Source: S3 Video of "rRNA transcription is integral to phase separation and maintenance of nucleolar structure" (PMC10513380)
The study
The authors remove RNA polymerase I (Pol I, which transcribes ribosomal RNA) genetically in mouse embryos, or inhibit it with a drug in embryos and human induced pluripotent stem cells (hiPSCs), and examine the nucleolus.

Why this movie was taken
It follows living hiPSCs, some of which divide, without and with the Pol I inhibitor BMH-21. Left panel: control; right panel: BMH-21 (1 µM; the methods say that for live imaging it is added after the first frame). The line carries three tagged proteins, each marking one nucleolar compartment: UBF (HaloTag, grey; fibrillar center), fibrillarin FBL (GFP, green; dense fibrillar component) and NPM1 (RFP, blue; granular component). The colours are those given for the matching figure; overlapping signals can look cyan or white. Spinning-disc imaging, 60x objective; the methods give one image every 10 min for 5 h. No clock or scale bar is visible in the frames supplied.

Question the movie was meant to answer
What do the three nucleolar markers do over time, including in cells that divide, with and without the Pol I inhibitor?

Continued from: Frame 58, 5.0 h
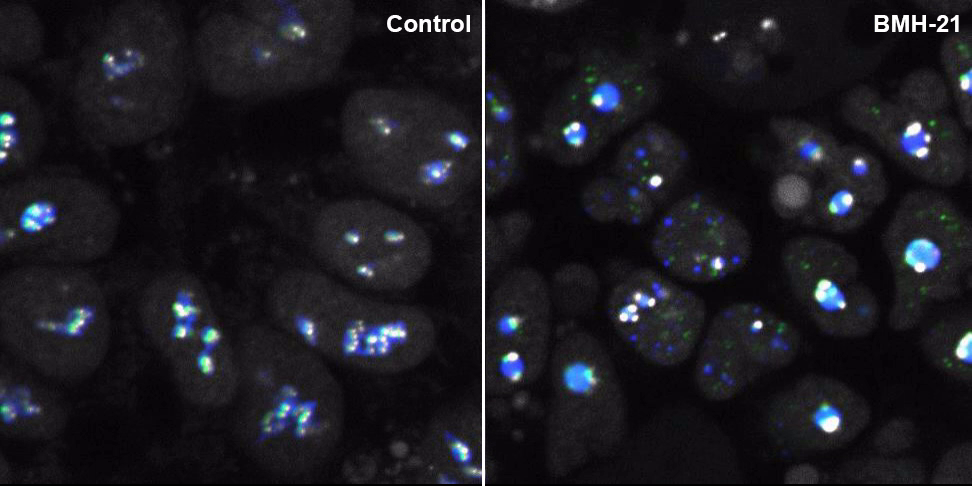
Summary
Ribosomal DNA, its transcription and phase-separating proteins together build the nucleolus: UBF marks rDNA, FBL surrounds it, and NPM1 forms the outer layer. Control interphase nucleoli stayed lobed and finely dotted for 5 h. Under BMH-21, undivided cells' nucleoli, already rounder at the start, rounded further over about 2 h (median eccentricity 0.70 to about 0.5). By 2.0 h some were smooth NPM1 spheres with rim UBF spots and FBL caps, and from about 2.3 h UBF lay nearer the surface on average. They persisted to 5.0 h.

Mitosis left nearly bare UBF spots in both conditions: in a control cell at 0.3 h and another at 1.5 h, and in drug-treated cells at 1.1 h (two) and 4.2 h (one). In the three cells followed through separation, sister rDNA parted at 2.0–2.3 h and FBL returned within 10 minutes. Both control divisions then gathered FBL around UBF, and NPM1 30–40 minutes later. Drug-treated daughters kept dense, FBL-poor UBF spots and scattered FBL puncta to 5.0 h, although NPM1 gradually came to border UBF. Nascent pre-rRNA probably provides the scaffold that holds old layers together and seeds new ones.

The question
Without the inhibitor, UBF, FBL and NPM1 remain layered in interphase, come apart in mitosis and reassemble in daughters in the order FBL, then NPM1. With it, undivided cells segregate UBF to the rim of persisting bodies. FBL partly joins these caps, but still overlaps NPM1 in many cores. Daughters keep all three proteins but do not rebuild layered nucleoli within about 2.5 h: FBL stays mostly off the rDNA, while NPM1 reaches it late.

The movie answers this clearly for the cells followed: 0.0 and 2.0 h show segregation, 2.0 h bare mitotic UBF, and 2.9, 3.6 and 5.0 h the daughters' divergence. It answers only partly in general, because few cells divide, focus varies, bright UBF spots hide overlapping signal, and drug effects beyond Pol I, or later recovery, are untested.

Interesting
1. In drug-treated daughters, NPM1 around UBF rises from almost none at 2.9 h to the control level at 5.0 h, while FBL stays at about a quarter of control or less. NPM1 may thus reach silent rDNA without the FBL layer that precedes it in controls. Moderate to high confidence, from four daughters. Three-dimensional imaging, pre-rRNA FISH and drug washout could test this.

2. Undivided drug-treated nuclei gain FBL puncta outside the nucleolus, recurring from about 2.7 h and widespread by 4.6 h; the companion BMH-21 movie shows them too. FBL may slowly leave inherited bodies, so their persistence may be temporary. Moderate confidence; Cajal bodies or focus could contribute. Coilin co-staining, photoconvertible FBL and longer imaging would help.

3. As the control cell entered mitosis near 1.4 h, UBF briefly gathered into edge foci, resembling drug-treated interphase nucleoli. Natural Pol I shutdown, which fades gradually toward metaphase in another line (PMC9606689), may cause the same segregation before disassembly. Low confidence, from one cell at 10-min intervals. Faster imaging with a Pol I reporter and a mitotic kinase sensor could establish the order.

